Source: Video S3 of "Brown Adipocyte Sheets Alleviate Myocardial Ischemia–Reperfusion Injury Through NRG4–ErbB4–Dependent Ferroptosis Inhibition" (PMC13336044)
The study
The authors grow rat brown adipocytes (BA) into sheets on biodegradable PLGA fibre scaffolds, place them on rat hearts after ischemia–reperfusion, and test medium conditioned by the sheets on cultured human cells exposed to hypoxia/reoxygenation (H/R).

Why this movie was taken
It is one of three bright-field recordings of cardiomyocyte beating (Video S1 Control, S2 H/R, S3 H/R+BA); the label in the frames reads H/R+BA. The cells are cardiomyocytes derived from human induced pluripotent stem cells (line 253G1). They had 12 h in 1% oxygen in serum-free, low-glucose medium, then 12 h of reoxygenation with BA sheet-conditioned medium in place of regular medium. Single panel, no fluorescent marker; grey levels are transmitted light only. Such recordings were analysed with the ImageJ plugin MUSCLEMOTION for beat frequency, contraction amplitude and contraction and relaxation velocities. Scale bar 100 µm. Frame interval and duration are not stated; about half of the 601 frames are repeats.

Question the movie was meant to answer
Do the cardiomyocytes beat under this condition, and if so, how often, how strongly and how fast do they contract and relax?

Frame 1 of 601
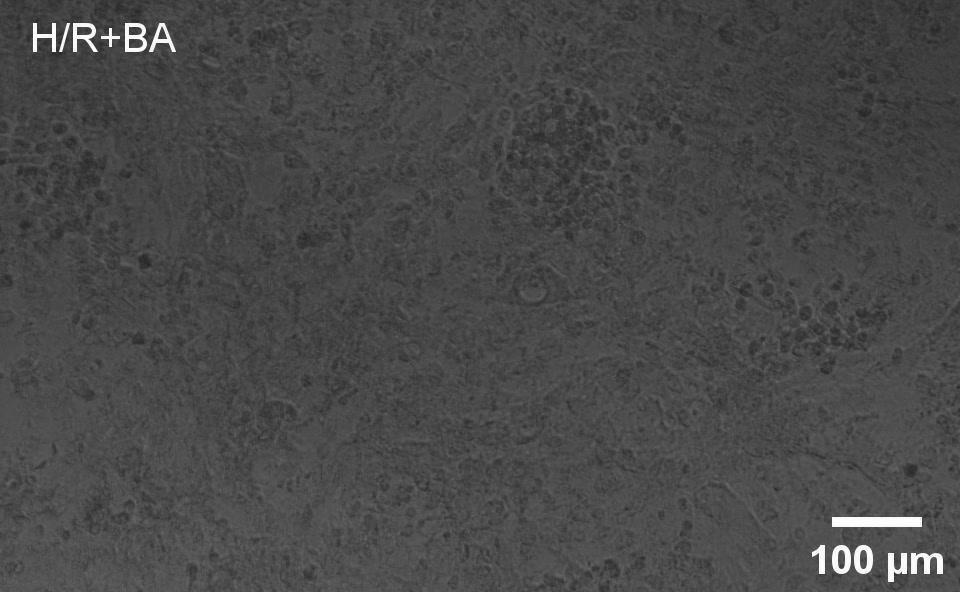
The human iPSC-derived cardiomyocytes form a largely continuous layer that should work as a small piece of spontaneously active heart muscle. In such cultures, pacemaker-like cells depolarise on their own, gap junctions carry the action potential to neighbours, calcium entry triggers sarcoplasmic reticulum release, and myosin pulls on actin until calcium is pumped away. Each beat therefore tugs the whole attached layer, and relaxation returns it to its resting shape.

Hypoxia with little glucose starves this cycle of ATP, and reoxygenation typically adds oxidative stress, calcium overload and mitochondrial damage. The experiment asks how the cells beat when factors secreted by brown adipocyte sheets are present during reoxygenation; contraction reports on force and excitation, relaxation largely on calcium removal.

Here, after both 12 h periods, much of the layer remains attached, with flattened, textured cells and faint elongated strands between them. Several clusters of dark, rounded cells, about 10–15 µm across, sit in or on it. They may be injured or dying cells, but loosely attached aggregates would look similar without a viability marker. One frame cannot show whether the layer is contracted, relaxed or quiescent, and survival cannot be credited to the conditioned medium without the H/R comparison.

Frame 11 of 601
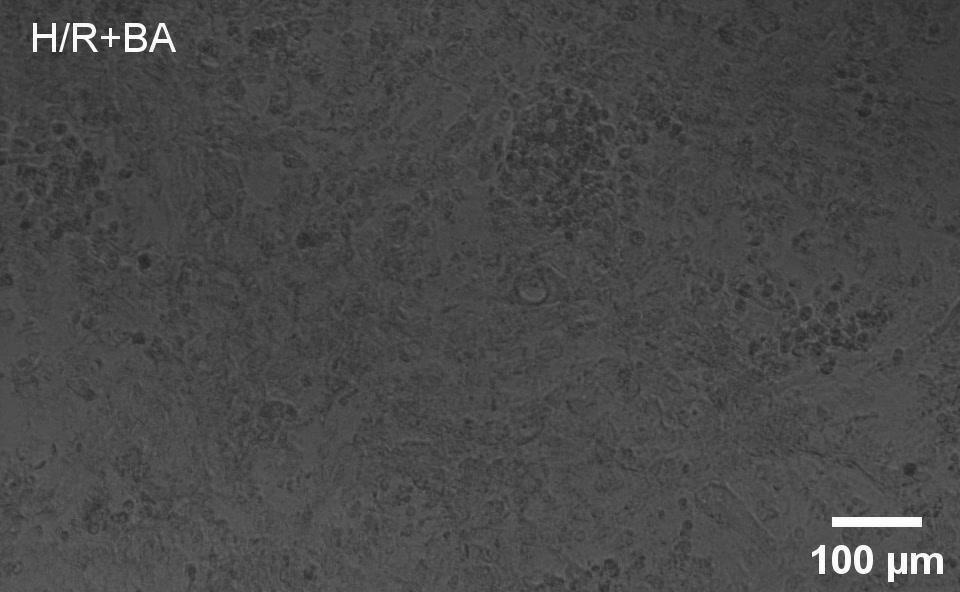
The cardiomyocyte layer starts to contract: the resting layer shows a first coordinated shift at about frames 5–7, and it is still growing at frame 11. The movement is small. Ribbed, flattened cells beside the smooth cell-poor patch have pulled the patch's border about 1.8 µm toward themselves, the cells between the large central cell and the right-hand rounded-cell cluster have moved about 0.9 µm, and the isolated dark cell about 1.2 µm toward that cluster.

Nearly simultaneous onset across several hundred micrometres fits an action potential spread by gap junctions, with calcium entry triggering sarcoplasmic reticulum release and myosin pulling on actin in many cells together. Neither voltage nor calcium is reported here, so that chain is inferred from what is known of cardiac muscle. The layer grips a stiff dish and its neighbours, so the cells probably develop much more tension than their small shortening suggests. The layer is therefore excitable and contractile after H/R; its rhythm cannot be read from one onset.

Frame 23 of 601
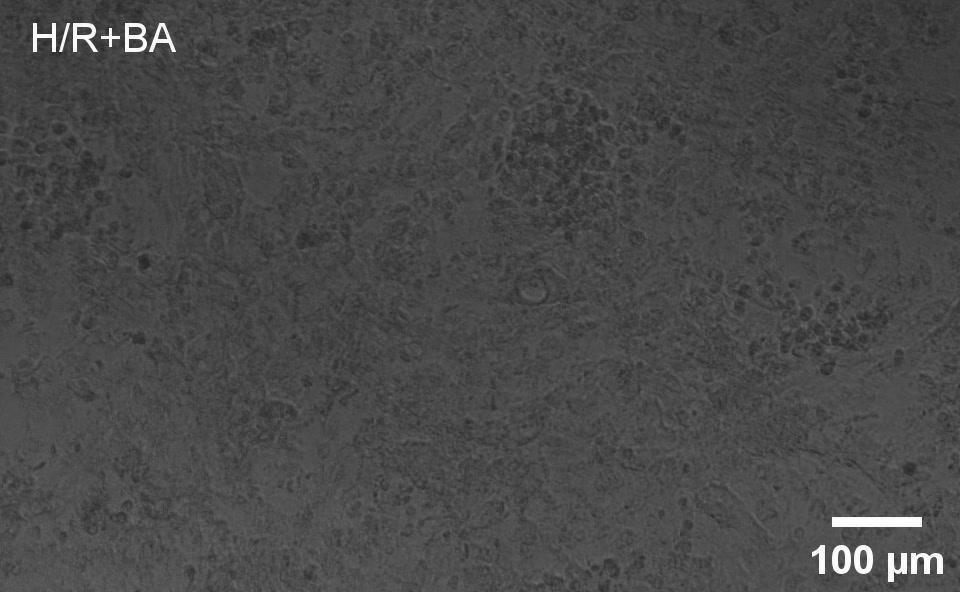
The cardiomyocyte layer completes its first contraction, reaching peak shortening at about frames 21–23. The ribbed cells have pulled the border of the cell-poor patch about 2.8 µm, and the cells between the large central cell and the right-hand cluster have moved about 1.9 µm. The isolated dark cell and that cluster have come about 2 µm closer, so the tissue between them has shortened.

Shortening is uneven. The middle of the largest rounded-cell cluster moves only about 0.25 µm, and the dark clump only about 0.6 µm. Each actively shortening region pulls on its neighbours: the tissue between the patch and the clump lengthens slightly as the ribbed cells shorten. Uneven contraction is also reported in other pluripotent-cell cardiomyocyte monolayers (PMC5805275), so it need not mean injury, though lost or uncoupled myocytes would have a similar effect. At this peak, cross-bridge force is probably balanced by the stretched neighbours and the adhesions to the dish.

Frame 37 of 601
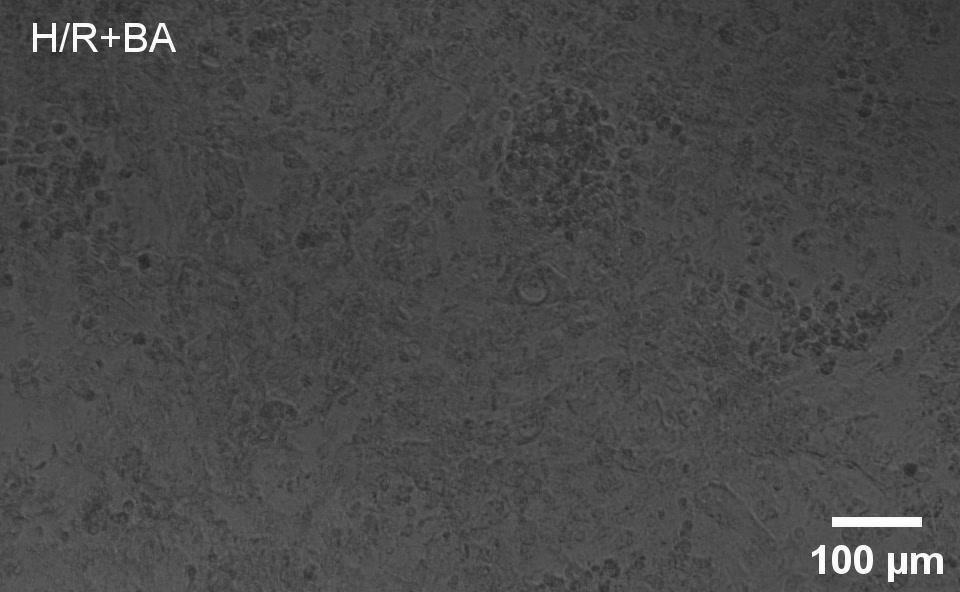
The cardiomyocyte layer relaxes, undoing the contraction that peaked just before. The ribbed cells let the border of the cell-poor patch slide back, from about 2.8 µm of displacement to about 1.3 µm, and the cells between the large central cell and the right-hand cluster fall from about 1.9 to 0.9 µm. The isolated dark cell backs away from that cluster.

The cells retrace their contraction path, as expected when cytosolic calcium falls, cross-bridges detach and stretched adhesions and neighbours pull the layer back. SERCA and the sodium–calcium exchanger normally do most of that calcium removal; the movie shows only the mechanical result. The recoil is under way everywhere that shortened, which argues against a region locked in contracture by ATP loss among the moving cells. Whether each place returns fully to its resting position is not yet settled.

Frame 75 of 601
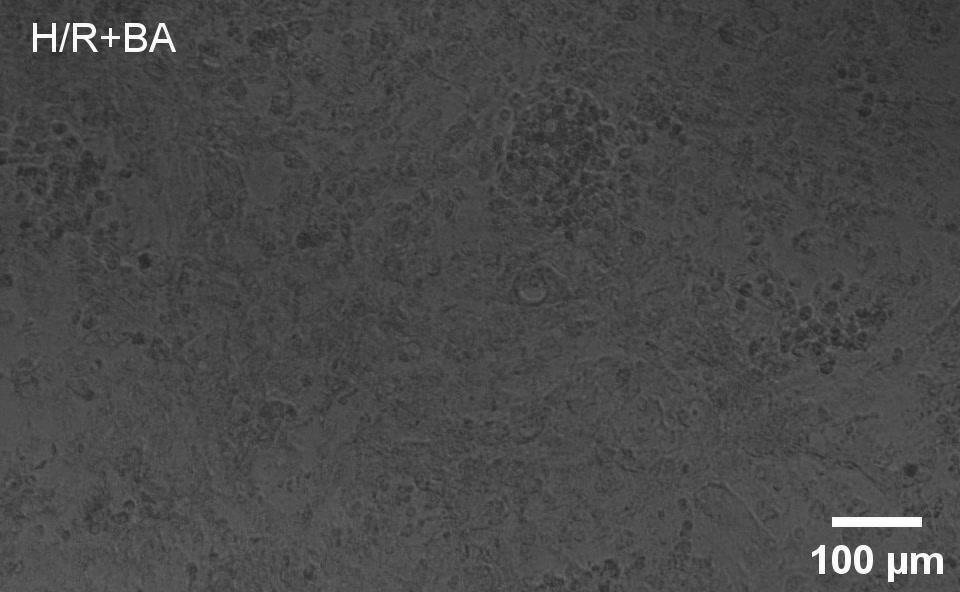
The cardiomyocyte layer finishes relaxing and then rests. Residual displacement falls to about 0.4 µm or less by frame 45 and to the measurement limit, roughly 0.1 µm, soon after; it stays there to frame 75. The dark clump, the border of the cell-poor patch and the rounded-cell clusters all regain their starting positions.

This is mechanical diastole: few cross-bridges pull, and pacemaker-like cells are probably drifting back toward threshold. Full recovery of the resting shape means the contraction left no lasting shortening, so calcium removal and ATP supply were sufficient to detach the cross-bridges that formed. The whole event, from first shortening to rest, occupied about 40–45 frames. The pause has already lasted about 25 frames, so rest already takes a substantial part of the cycle.

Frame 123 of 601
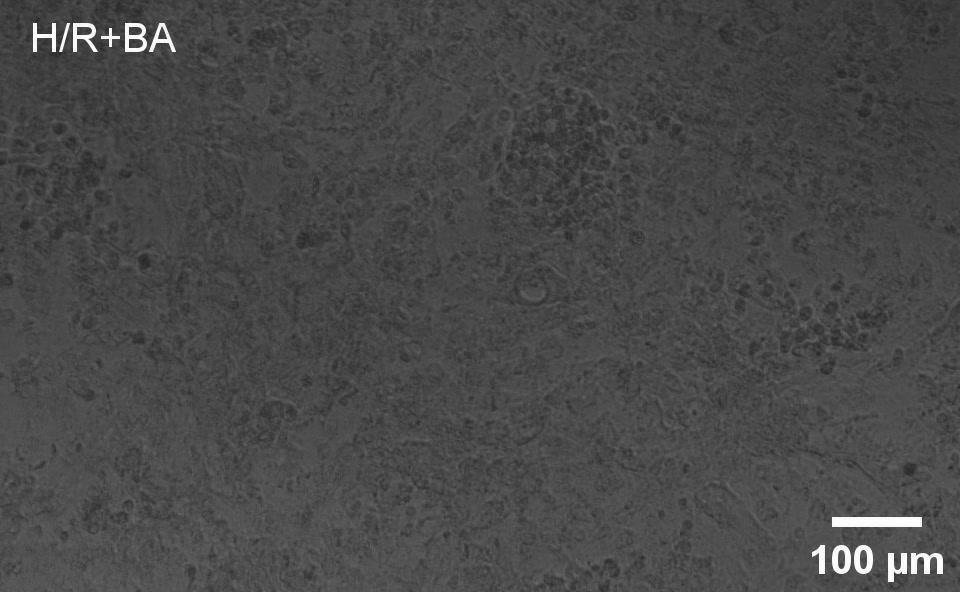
The cardiomyocyte layer rests through most of this stretch and then begins a second contraction at about frames 115–118, so it beats repeatedly. By frame 123 the ribbed cells have pulled the border of the cell-poor patch about 2.3 µm, and the isolated dark cell has moved about 1.5 µm toward the right-hand cluster.

The new beat begins about 110 frames after the first, and the cells move in the same directions as before. Self-sustained repetition fits spontaneous pacemaking: pacemaker-like cells have again reached threshold and gap junctions have recruited the rest. The same fibres pulling against the same neighbours would explain why the pattern repeats. The rounded-cell clusters shift with the layer without detaching, so they stay mechanically attached, although passive carriage says nothing about their viability. Two onsets give a first interval but not yet its regularity, and the real time per frame is not stated.

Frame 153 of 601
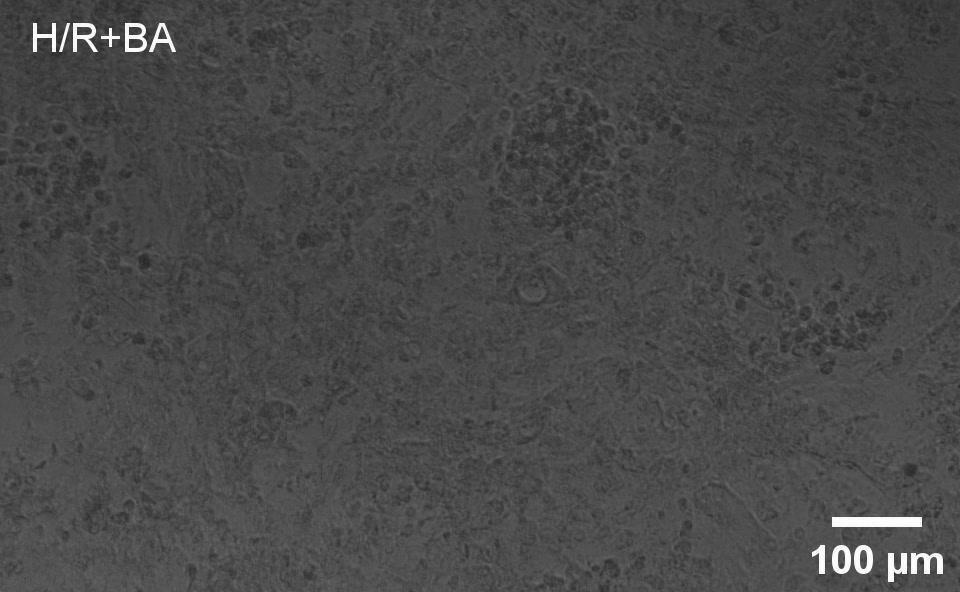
The cardiomyocyte layer completes its second beat: it reaches peak shortening at about frame 133 and has nearly relaxed by frame 153. The ribbed cells again pull the patch border about 2.8 µm at peak, matching the first beat, and the isolated dark cell again moves about 1.8 µm. By the end, about 0.8 µm remains at the ribbed cells and 0.3 µm at the dark cell.

The equal amplitude suggests that the preceding pause let the sarcoplasmic reticulum refill and the channels recover, so that a similar calcium release could recruit similar numbers of cross-bridges. That is inferred, because only movement is recorded. The ribbed cells hold their displacement a little longer than the cells around the right-hand cluster. Slower local calcium removal could do this, as could slower elastic recoil of the tissue they had stretched.

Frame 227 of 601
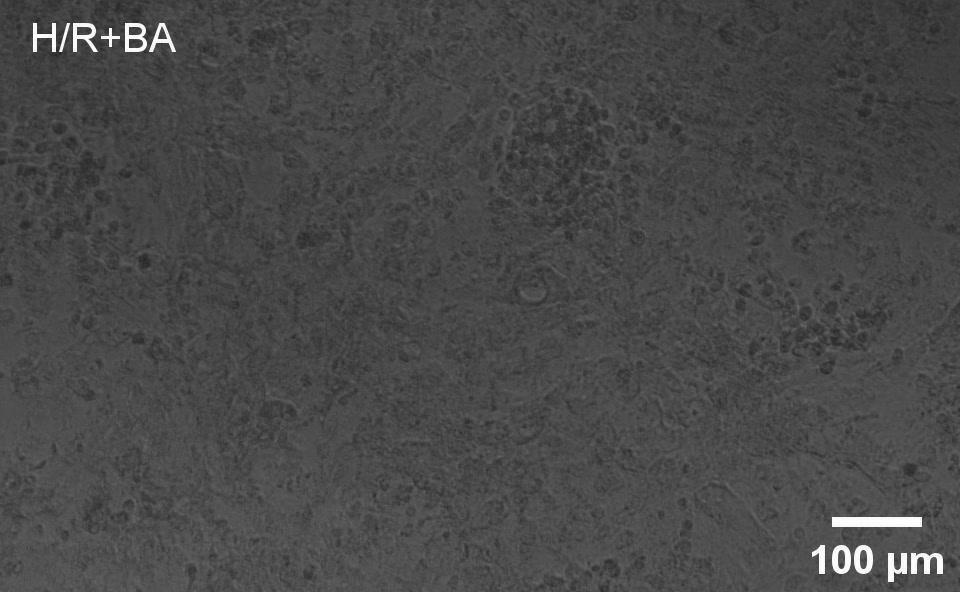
The cardiomyocyte layer finishes relaxing, rests for about 60 frames, and starts a third contraction at about frames 222–225. At frame 227 the ribbed cells beside the cell-poor patch have already completed more than half of their usual shift, whereas cells between the large central cell and the right-hand cluster have made only about a quarter of theirs.

The ribbed cells also led in the earlier beats, by about two or three frames at half of full shortening. Excitation may reach them first, or they may turn it into movement faster; motion alone cannot separate these. In another hiPSC-cardiomyocyte sheet, contraction began at several sites although electrical excitation crossed in one direction (PMC7511828), so an early mover need not be the pacemaker. The new beat starts about 107 frames after the second, close to the previous interval, which points to a steady rhythm.

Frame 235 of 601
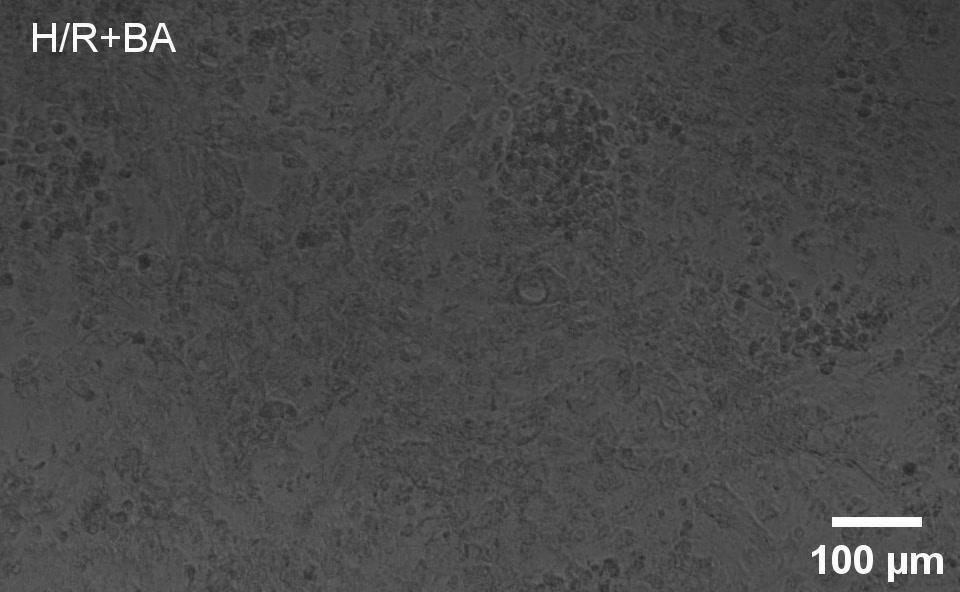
The cardiomyocyte layer is in the fast phase of its third contraction. Within these eight frames the cells between the large central cell and the right-hand cluster go from about 0.6 to 1.7 µm of displacement, the isolated dark cell from about 0.9 to 1.8 µm, and the early-moving ribbed cells from about 1.7 to 2.8 µm.

This is the phase in which calcium release normally exposes actin sites and cross-bridges attach faster than they detach. The cells around the right-hand cluster move at an average of about 0.14 µm per frame; the time per frame is not stated, so this cannot be given per second. The ribbed cells slow down near their limit while the later-moving cells catch up, so the layer approaches peak tension together despite the staggered start. Contraction velocity is therefore readable here, in relative terms.

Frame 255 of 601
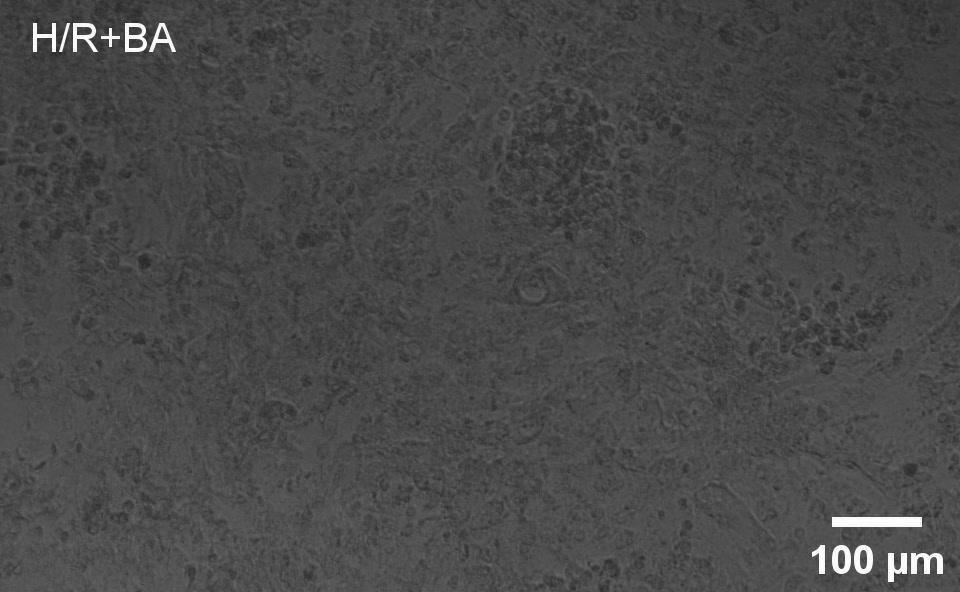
The cardiomyocyte layer reaches the peak of its third contraction at about frames 239–243 and is relaxing by frame 255. The ribbed cells reach about 2.8–3 µm of displacement and fall back to about 1.4 µm; the cells between the large central cell and the right-hand cluster fall from about 2 to 0.6 µm.

The large central cell takes part. At peak it lies about 0.7 µm toward the large rounded-cell cluster, whose lower edge moves about 0.6 µm toward it, so the two approach by about 1 µm and then separate. The central cell could be contracting itself, but its movement is less than that of the cells beyond it, which makes passive carriage by attached neighbours the simpler reading. Slight changes in the sharpness of its border do not separate these possibilities. The recovery is what calcium removal and cross-bridge detachment should produce.

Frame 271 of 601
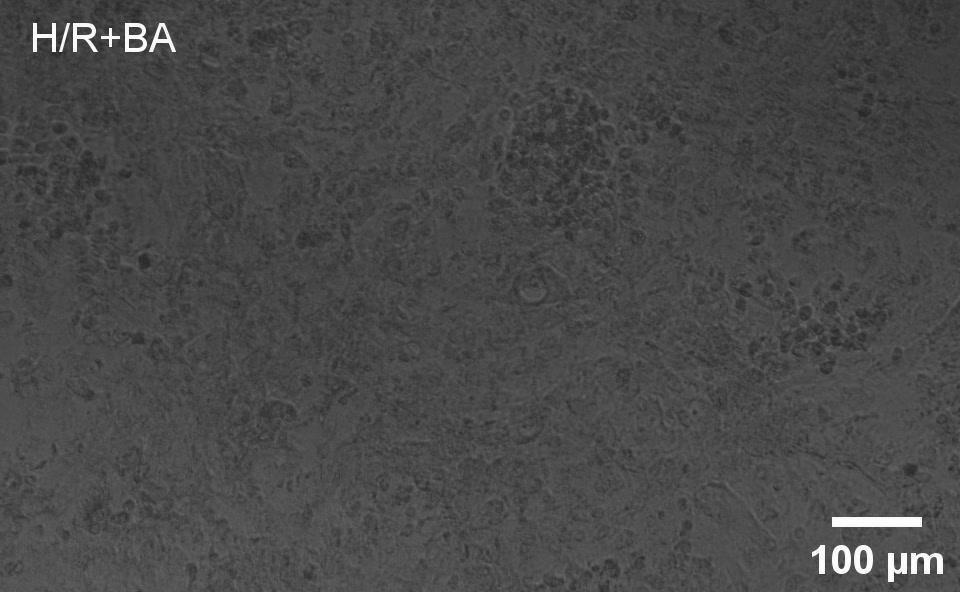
The cardiomyocyte layer completes its third relaxation and is at rest again by about frames 260–265. The border of the cell-poor patch, the large central cell and the isolated dark cell return to within about 0.3 µm of their earlier resting positions, and the small remainder is shared by the whole field, so it is drift rather than residual tension.

Three full cycles now show the shape of a beat. Most places take about 12 frames to go from a tenth to nine-tenths of their shortening and about 20 frames to give it back, so contraction is faster than relaxation. That asymmetry is ordinary for cardiac muscle: calcium is released in a burst but pumped away more slowly. A relaxation impaired by poor ATP supply to SERCA would be expected to lengthen the second phase, but this movie alone does not say what this layer's uninjured timing would be.

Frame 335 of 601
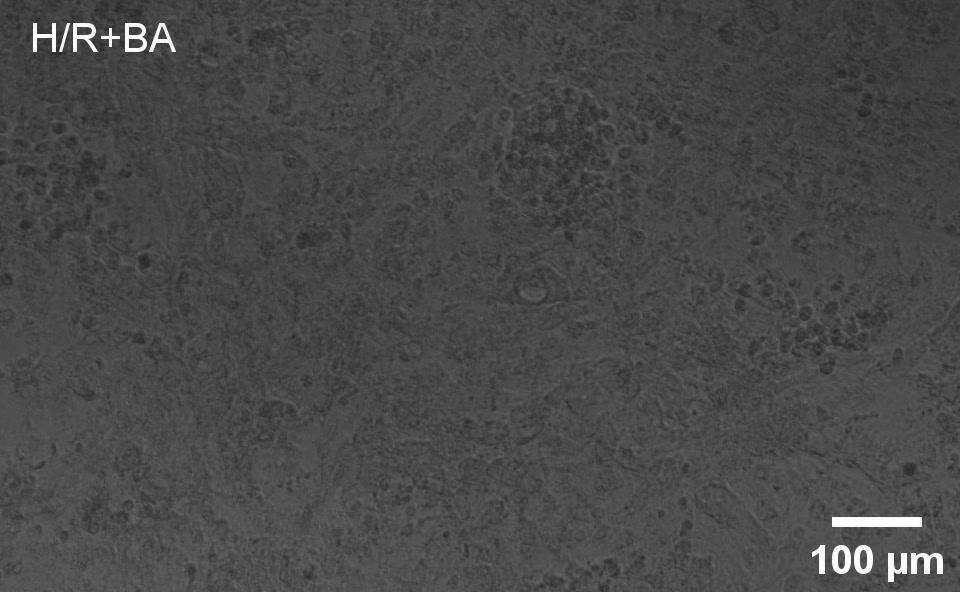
The cardiomyocyte layer rests for about 60 frames and begins a fourth contraction at about frames 328–331. By frame 335 the ribbed cells have pulled the border of the cell-poor patch about 2.3 µm, roughly three-quarters of their usual shift, while cells between the large central cell and the right-hand cluster have covered about 40% of theirs. The early start of the ribbed cells has therefore recurred in every beat.

The rounded-cell cluster at the edge of the field is drawn only weakly, having moved about 1 µm at earlier peaks. The tissue between this cluster and the ribbed cells shows strong local shortening at each peak, about 4%, so the ribbed cells appear to pull toward the quieter cluster rather than being pulled by it. The new beat starts about 105 frames after the third. A fixed lead by the same cells suggests a stable activation or contraction order rather than shifting pacemaker sites.

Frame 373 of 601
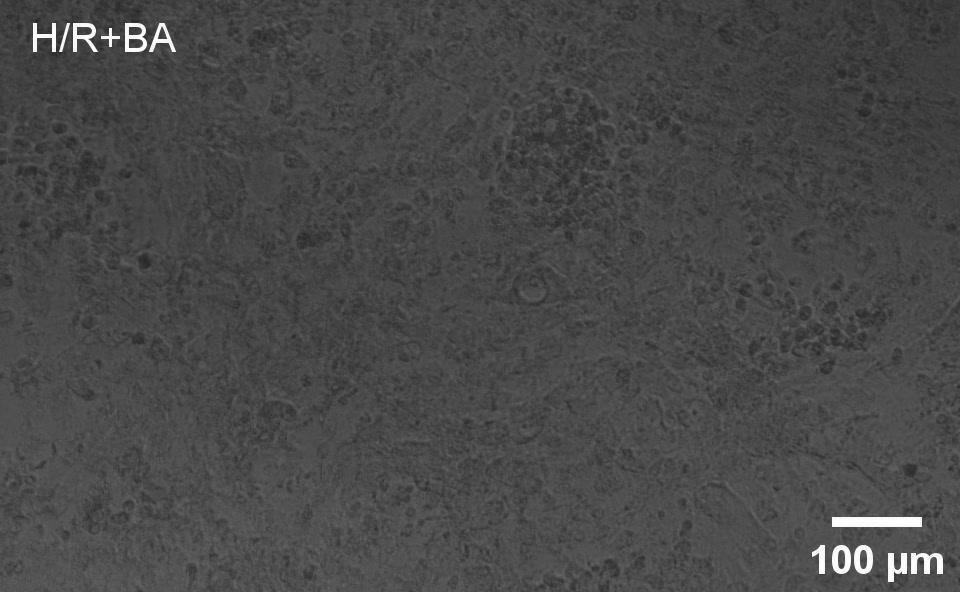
The cardiomyocyte layer completes its fourth beat, peaking at about frame 347 and returning to rest by about frame 368. The ribbed cells reach the same displacement as before, nearly 3 µm, and the cells between the large central cell and the right-hand cluster again move about 2 µm.

The largest rounded-cell cluster stays comparatively quiet, its middle shifting only about 0.25 µm while the layer around it moves several times farther. Its cells may be injured or loosely attached and generate little force, or a compact aggregate may resist being pulled; the movement fits both. The smooth cell-poor patch is displaced passively as its border is pulled. The working muscle is therefore distributed around and between these features, with the layer still continuous enough to transmit force across them. Recovery of the resting positions again argues against contracture.

